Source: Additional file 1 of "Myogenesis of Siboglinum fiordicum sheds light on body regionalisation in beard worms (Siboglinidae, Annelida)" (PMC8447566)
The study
The authors describe how muscles and the internal partitions between segments develop in larvae of the tube-dwelling marine worm Siboglinum fiordicum, using confocal and electron microscopy of fixed larvae. They also film live larvae of several stages to relate anatomy to movement.

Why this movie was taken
It records the behaviour of the trochophore, the earliest of the four larval stages studied, about 300-400 µm long. The worms were collected at 18-35 m depth near Bergen, Norway, and trochophores were obtained from the tubes of females, where they are brooded. The larvae are untreated and unstained, so colours are natural. The view is a single panel, filmed in the dish with an iPhone 6S on a stereomicroscope. The long translucent tube is not labelled but is presumably a maternal tube; the small brown bodies are presumably the trochophores named in the on-screen text. No scale bar, clock or frame interval is given, and playback speed is not stated.

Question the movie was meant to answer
How do live trochophores behave, do they move, and if so, does their body change shape as they do?

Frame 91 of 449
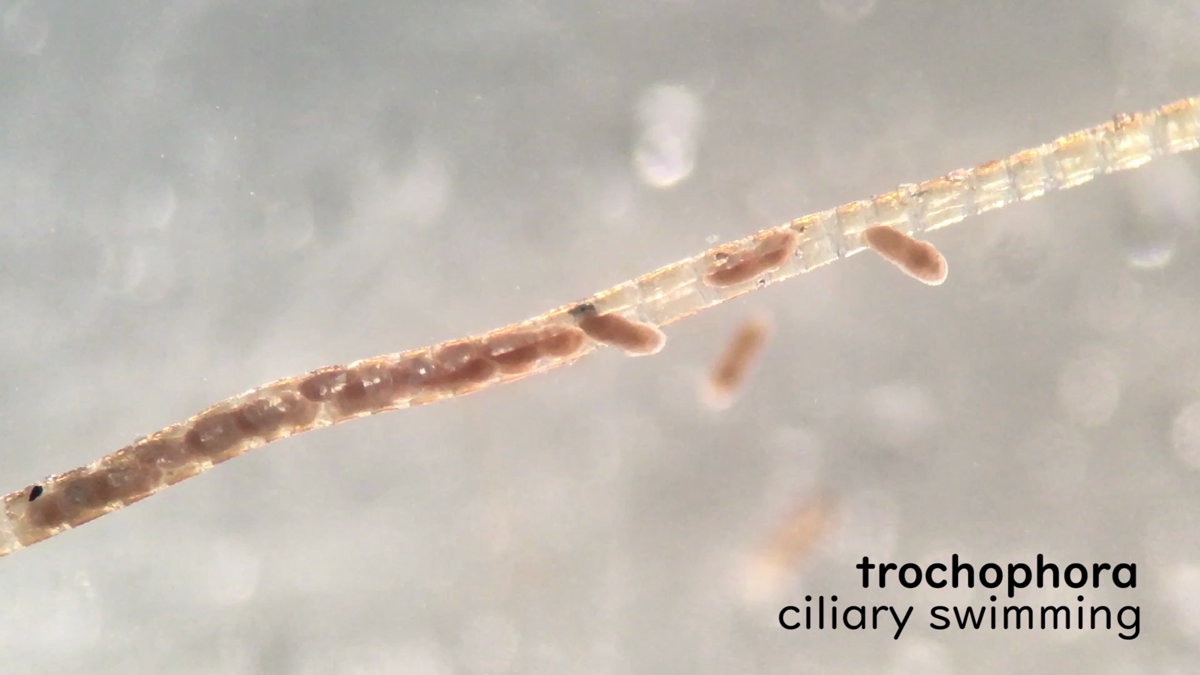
The trochophores are brooded inside what is presumably their mother's tube, the flexible chitin sleeve that frenulate worms secrete, seen here with its ring-like banding. Nearly half of the visible tube holds a crowded file of plump, opaque larvae, mostly lying lengthwise, as the narrow bore would require. Their bodies are probably rich in yolk: in later larvae of this species the gut is a yolk store rather than a feeding organ (PMC9613708).

A trochophore normally swims with bands of multiciliated cells, a prototroch near the front and usually a telotroch near the rear (PMC10984269), whose coordinated beating pushes water backward. Muscle could instead bend or shorten the body, so the test is whether larvae travel while keeping their shape; the caption already names ciliary swimming.

At this moment, one larva sits apart farther along the tube, two project obliquely past its wall, and two blurred ones lie beside it at another depth, apparently free in the water. The larva by the dark spot may be leaving through an opening or merely overlapping the tube. The sharply focused larvae outside are nearly straight rods, but each already carries a low shoulder toward its outer end, perhaps a groove near a ciliary band. Their cilia are not resolved, and a single frame cannot show who is moving.

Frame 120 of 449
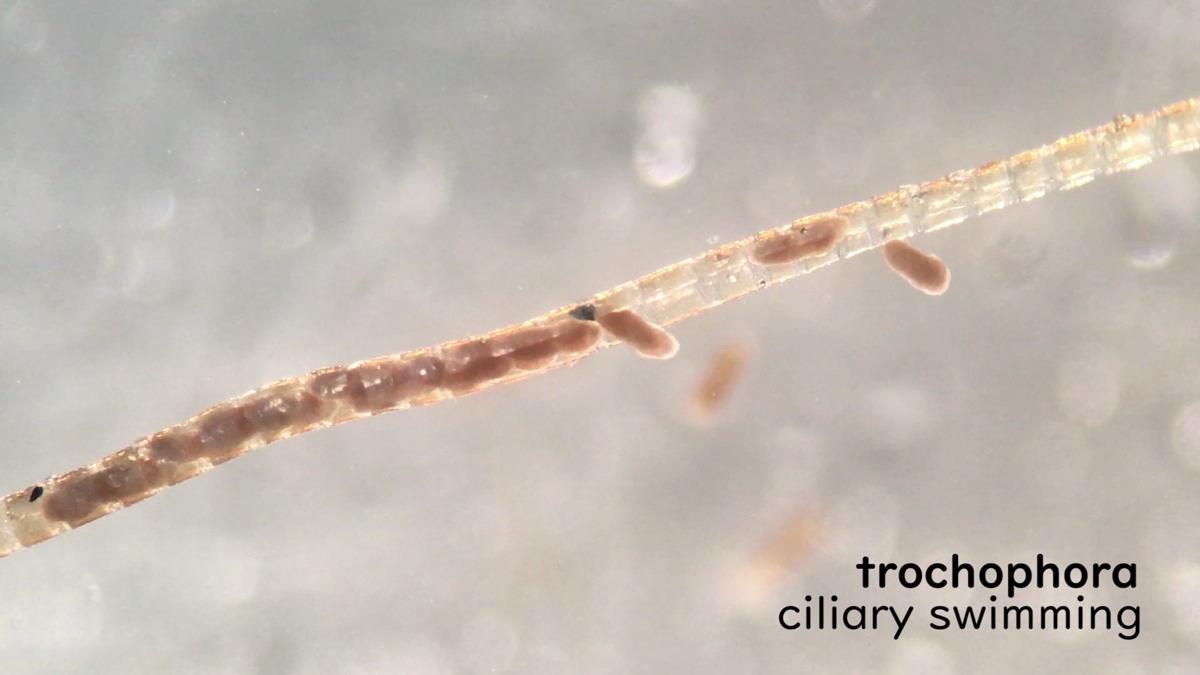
The trochophores are gliding without bending or shortening, as expected if ciliary beating rather than body-wall muscle drives them. The lone larva inside the tube advances steadily, by about half its body length, away from the crowded brood and past stationary rings of the wall, while its outline stays rod-like. The packed file creeps the same way much less, leaving more empty tube behind its last member. Such shared motion could come from many larvae beating together, neighbours pushing, or water flowing through the bore.

Outside, the larva farthest along the tube has drawn clear of the wall, and the nearer blurred one travels lengthwise away from the tube on a different heading. Fine suspended specks show a weak current in the dish, drifting slowly past the tube and toward the end the brood is heading for. The nearer blurred larva moves almost directly against that drift, so it is swimming rather than being carried. The larva by the dark spot slides forward with its body straight, separating from the spot, which stays fixed to the tube. Whether it is exiting there or passing over the wall is still unresolved.

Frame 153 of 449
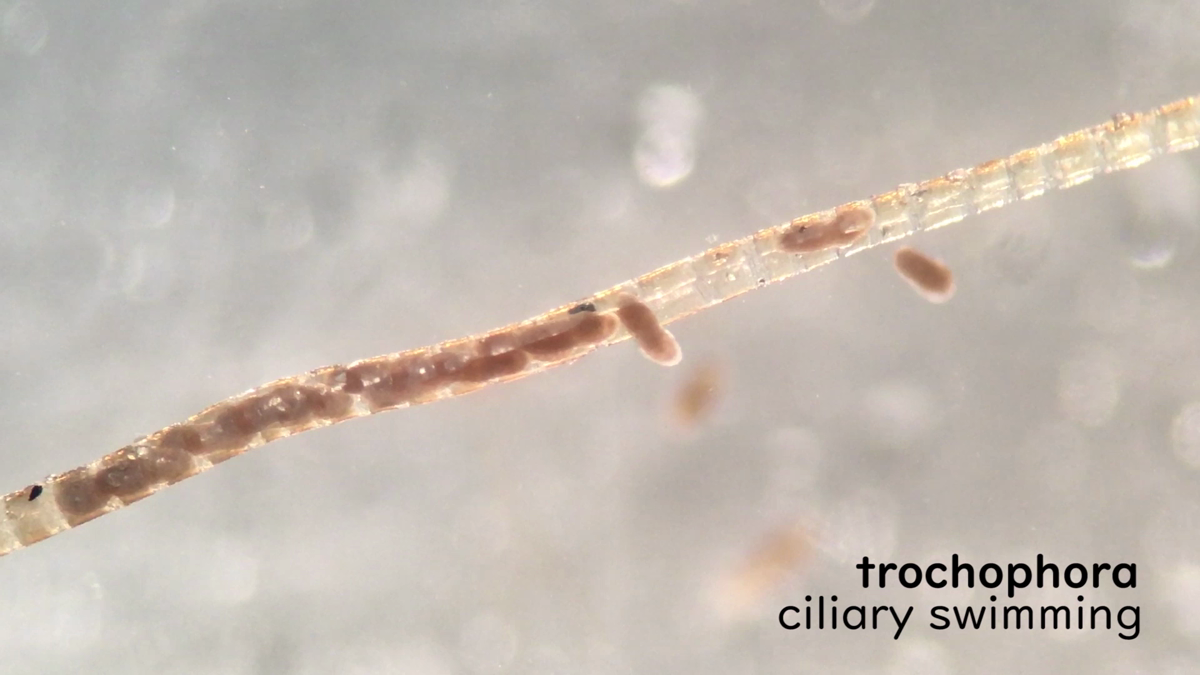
The trochophores keep travelling as stiff rods, and steering now shows as well as gliding: the larva near the dark spot pivots to lie more steeply across the tube, its outer tip nearly stationary while its inner end swings along the bore. Uneven ciliary thrust, or contact of one end with the tube, could produce this turn without bending. Its inner tip looks pale behind a bright ridge of the wall, while its outer part covers the tube's lower edge. The larva is therefore probably threaded through an opening, inner end still inside, rather than lying over an intact tube.

Inside, the lone larva advances about a third of its length, less than before, and the packed file follows by a shorter distance, with its leader now past the spot. Unequal progress argues against the whole brood being carried as one rigid plug, though water flow could still contribute.

The nearer blurred larva looks shorter as it moves away; it is probably tilting in depth, but contraction cannot be excluded.

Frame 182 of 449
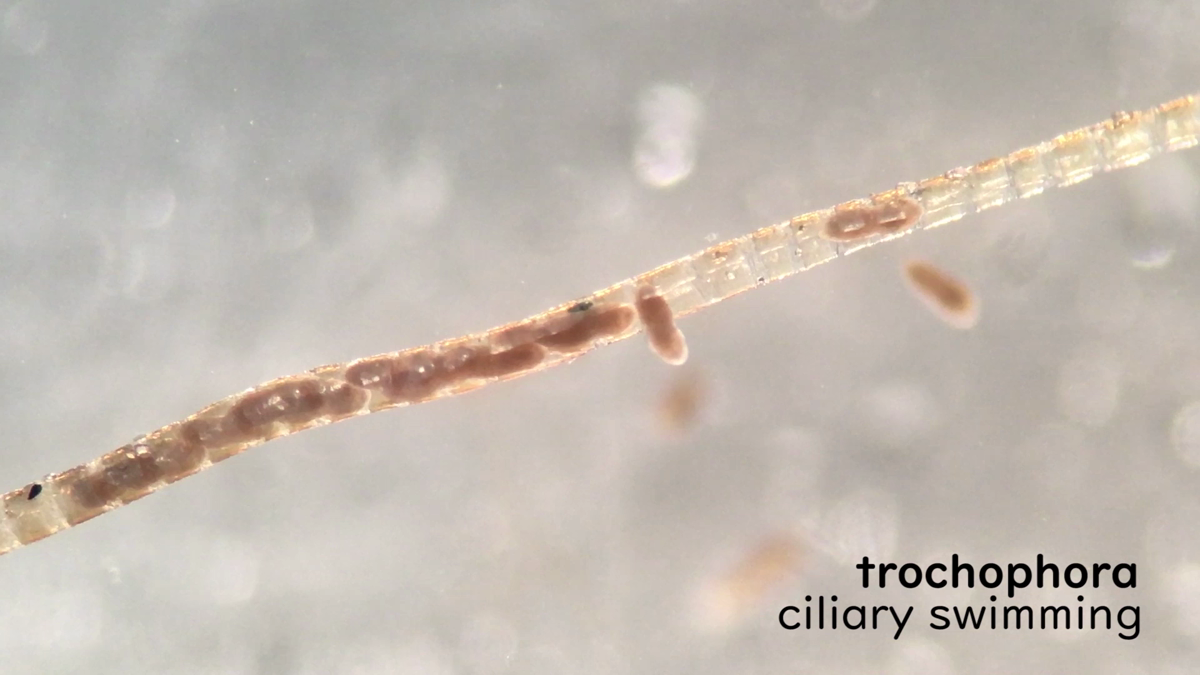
The trochophores continue to travel without any clear bending, which fits ciliary propulsion. The lone larva in the tube covers about half its body length, roughly one and a half times its last advance, while keeping its overall length. The whole brood file shifts too, leader and last member alike, but less than half as far. Such different progress in one bore favours individual thrust, although unequal crowding could also make shared water flow act differently on each larva.

The larva across the tube continues its pivot, its inner end moving along at about the pace of the file's leader just behind it. Its tip is still veiled by the wall, so both probably share the bore there, and a nudge through contact is possible, though coincidence is not excluded.

The free larva moves farther from the tube and appears longer and slightly slimmer as its focus softens; it is probably tilting toward the focal plane, but true elongation cannot be excluded. The two blurred larvae each creep about a sixth of a body length the opposite way along the tube, against the drift of suspended specks, so they too are swimming.

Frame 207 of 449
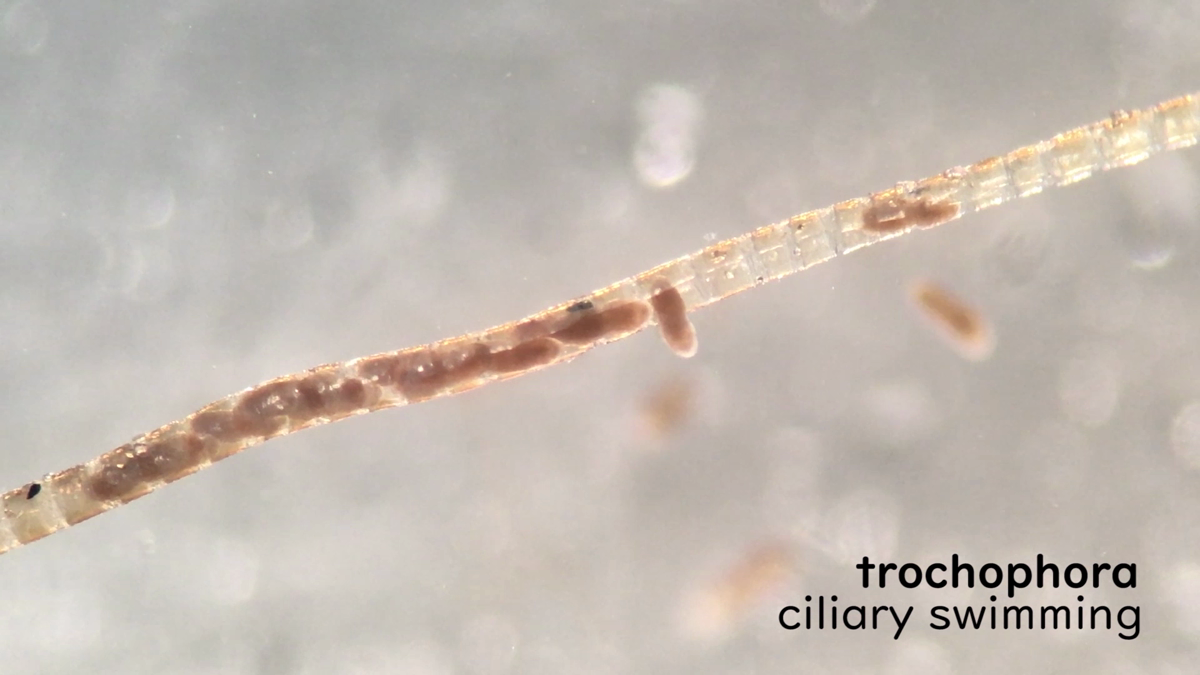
The trochophores hold a similar pace, as expected from continuous ciliary beating rather than separate muscular strokes. The lone larva advances steadily by about two-fifths of its length, and the brood file again moves less than half as far. The lone larva has also begun to leave the bore: its front half now hides the tube's lower edge, while bright streaks of the wall still cross its rear half and stay fixed as the larva slides past. Notches break its outline where it passes the wall, but its overall length holds, so wall distortion or a body groove is likelier than contraction.

The larva across the tube now shifts bodily along it more than it pivots, with the file's leader still close behind. Its inner tip remains veiled behind the wall's ridge, so it is still held partly inside, where the leader could nudge it.

The free larva moves obliquely to its long axis, so something besides thrust along its body, such as turning or sinking, probably contributes. The nearer blurred larva creeps the opposite way along the tube, still against the drift of suspended specks.

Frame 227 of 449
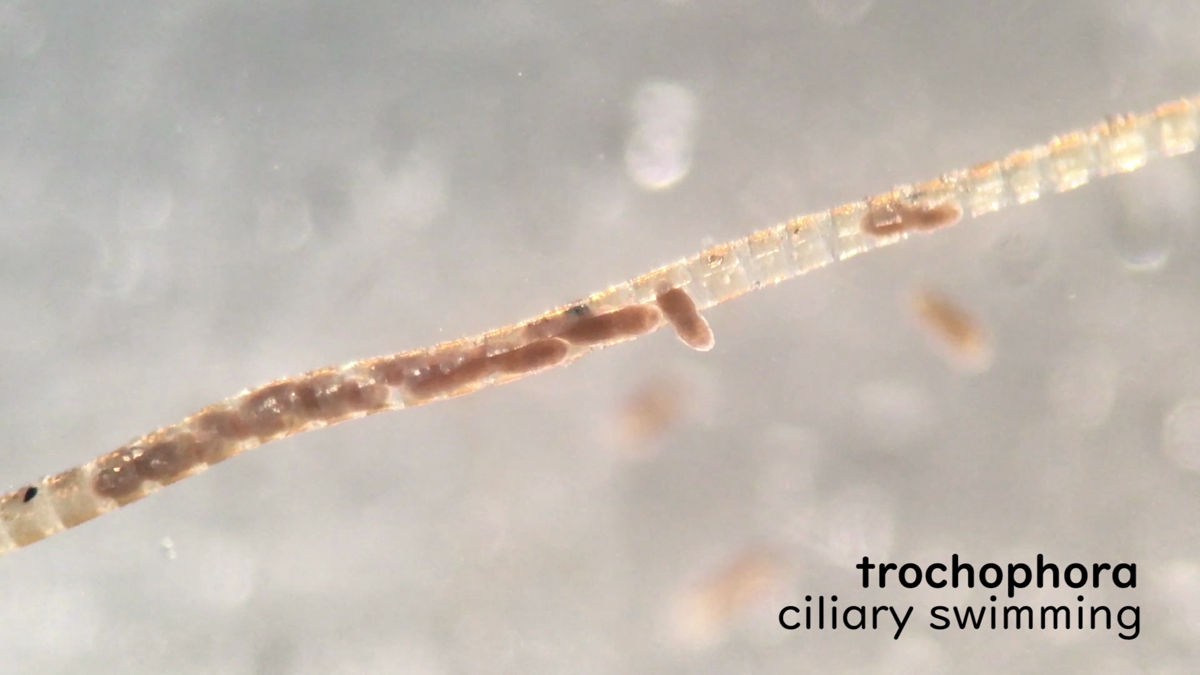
The trochophores no longer advance together: the lone larva has almost stopped half out of the tube, while the crowded file behind it still creeps forward by roughly an eighth of a larva's length. Since the file now outpaces the lone larva, shared flow through the bore explains the motion less well. Its front half covers the tube's lower edge and its rear half still lies behind the streaked wall, so the wall may be gripping it. It may instead have slowed its cilia; ciliary arrest under nervous control is known in the annelid Platynereis (PMC5531833), but the cilia are not resolved here.

The larva across the tube reverses its turn. Its outer tip now swings ahead of its inner end, which is still veiled by the wall and keeps pace with the file's leader close behind. The body stays straight, so uneven ciliary thrust or pushing at the inner end could rotate it without muscular bending.

The free larva barely moves beyond a slight shift of the whole scene, whereas the nearer blurred one continues backward along the tube, so the larvae outside also differ in activity.

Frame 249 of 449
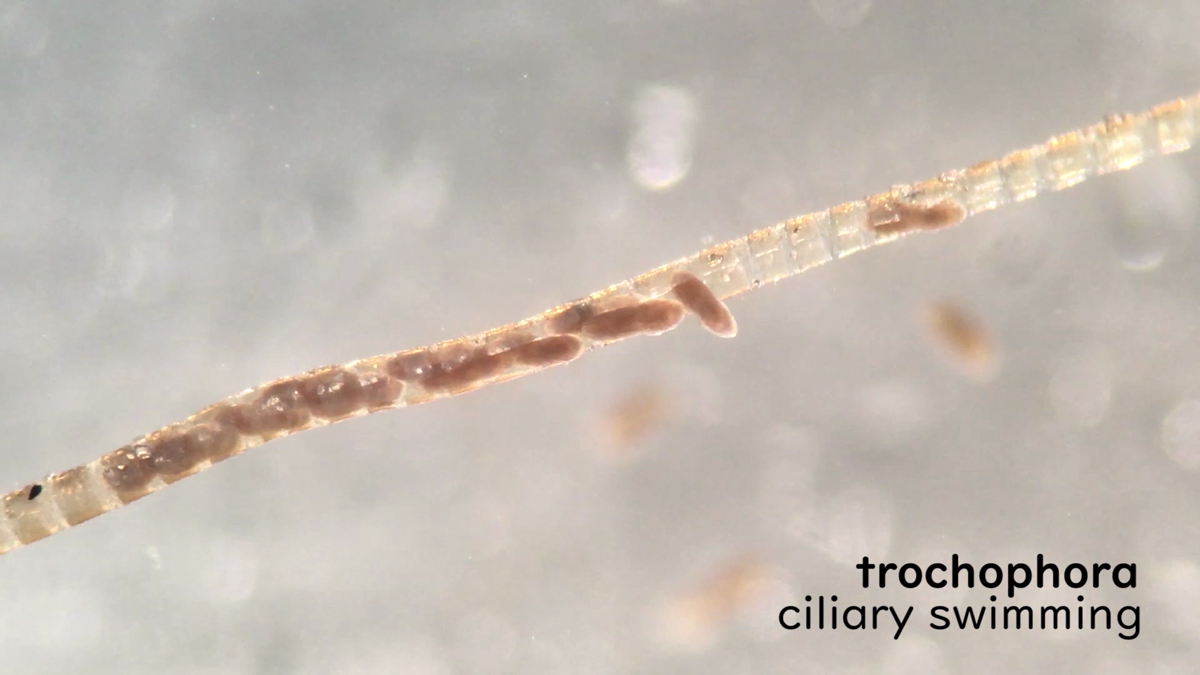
The brood file is now spreading out as the trochophores advance at different rates. The leader gains about a fifth of its length on the tube, while the larva behind it and the last member gain only about half that. Since the leader pulls ahead of its followers, pushing from behind is unlikely to drive it; its own ciliary thrust is the simpler explanation, with crowding probably slowing the rear. The lone larva stays fixed relative to the tube, still half behind the wall and half outside, so it is either idle or held there.

The larva across the tube keeps swinging its outer tip ahead while its body remains straight, and the leader's front now reaches its flank. Contact could help rotate it. Only its inner tip is still dimmed by the wall's ridge, and the leader's front shows no streaks over it, so both probably lie at an opened stretch of tube.

The blurred larva nearest the tube continues backward without clear bending, and its long axis is swinging into line with the tube, its path turning the same way. That is how a larva steering by its own cilia would travel. The free larva resumes moving slowly away, again on a different heading.

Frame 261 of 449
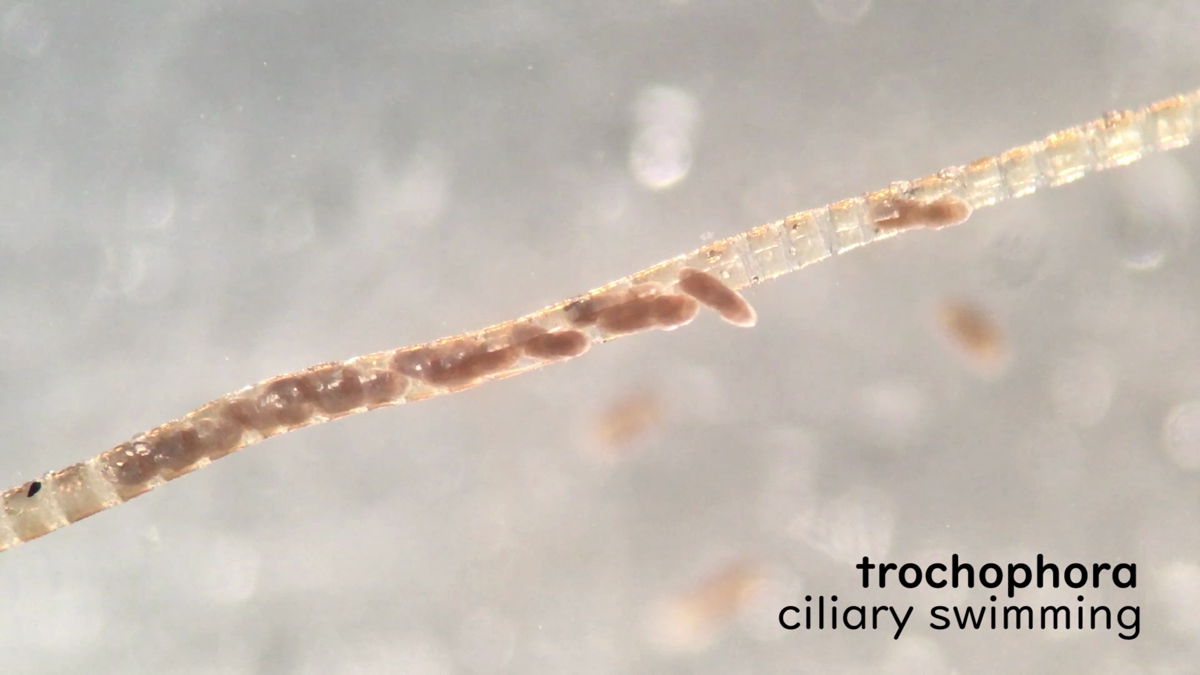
The trochophores' ciliary thrust is still spreading the brood file. The leader gains about a seventh of its length, the next larva roughly half that distance, and the last member almost nothing. That next larva now shows a distinct rear end as it separates from the body behind, which again favours individual propulsion over a shared push or flow. The lone larva creeps forward only slightly, so it is not firmly stuck, but it has not regained its earlier pace.

The larva across the tube turns mainly by sweeping its outer tip ahead, while its inner tip, barely veiled by the wall now, advances little and the leader's front stays against its flank. It stays straight but appears slightly longer; levelling out in depth is the likelier cause, though slight elongation cannot be excluded.

The leader's outline is now notched near its front. No wall streak crosses it there, and the larvae outside carry a similar shoulder, so a body groove is likelier than distortion by the wall.

The free larva and the nearer blurred one continue on opposing courses.

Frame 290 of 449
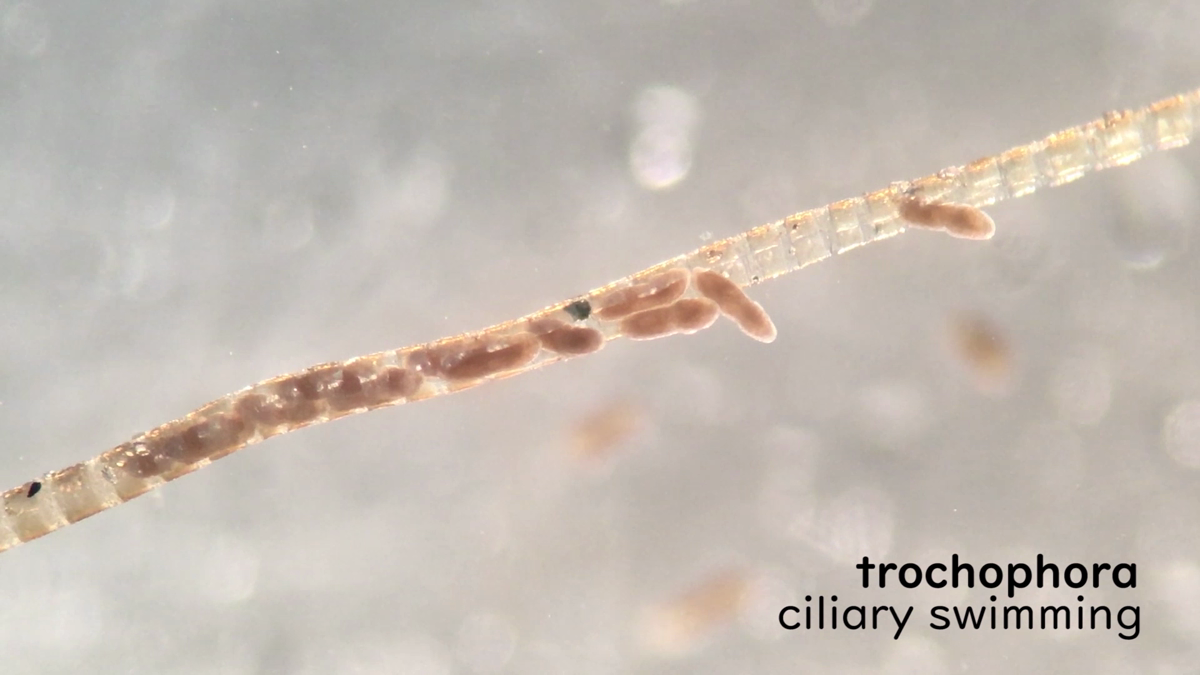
The lone trochophore has resumed travelling and is now turning out of the tube's line. It covers about a quarter of its length while its front swings obliquely past the wall, so its earlier halt was temporary. Its rear slides out from behind the bright streaks that crossed it, so it is probably leaving through an opening in the wall, although the rim is not resolved.

The ragged notches vanish as its body clears the ringed wall, supporting optical distortion, but a shallow waist persists on the exposed part. The file's leader and the larva across the tube have similar ones; this waist is probably a body groove, perhaps near a ciliary band, since it does not travel like a muscular wave.

The leader gains about a fifth of its length and parts from a neighbour lying alongside, which also clears the dark spot. Wall streaks still cross the neighbour but not the leader, so the leader has come out ahead of it. The larva across the tube frees its inner tip from the ridge and slides outward ahead of the leader, looking longer and possibly curving slightly; levelling out in depth could produce both.

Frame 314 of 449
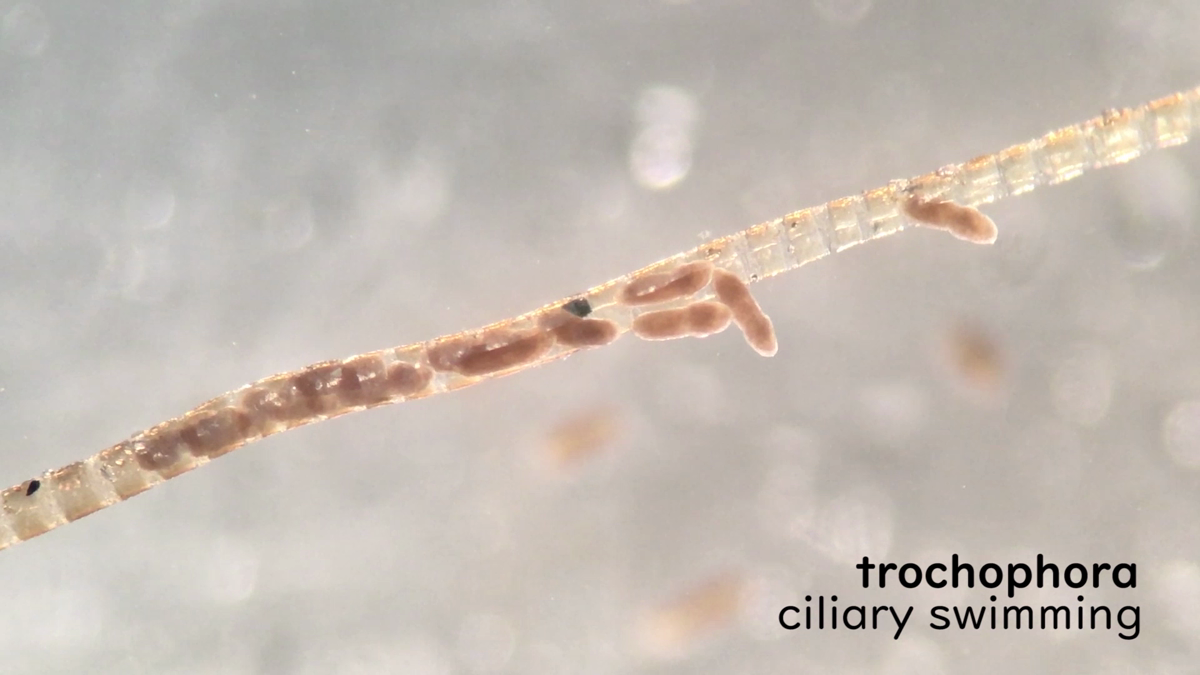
The brood is leaving the tube's line one larva after another, still by steady gliding. The leader advances about an eighth of its length, and most of its body now lies beyond where the tube's lower edge should run, with what looks like a thin edge of wall between it and its neighbour. The next larva follows toward the same place. That thin edge is probably the rim of an opening near the dark spot, though its full outline is not resolved.

The neighbour on the tube side covers about a quarter of its length, twice the leader's distance, and reaches the inner end of the larva lying across the tube. That larva's inner end is displaced along the tube, and its body turns steeper again. Contact may be pushing it, but uneven ciliary thrust could do the same.

The leader's waist travels with its body, supporting a fixed groove rather than a muscular wave. The lone larva, by contrast, has nearly stalled again and only tilts slightly. Near the tube, the blurred larva still moves backward.

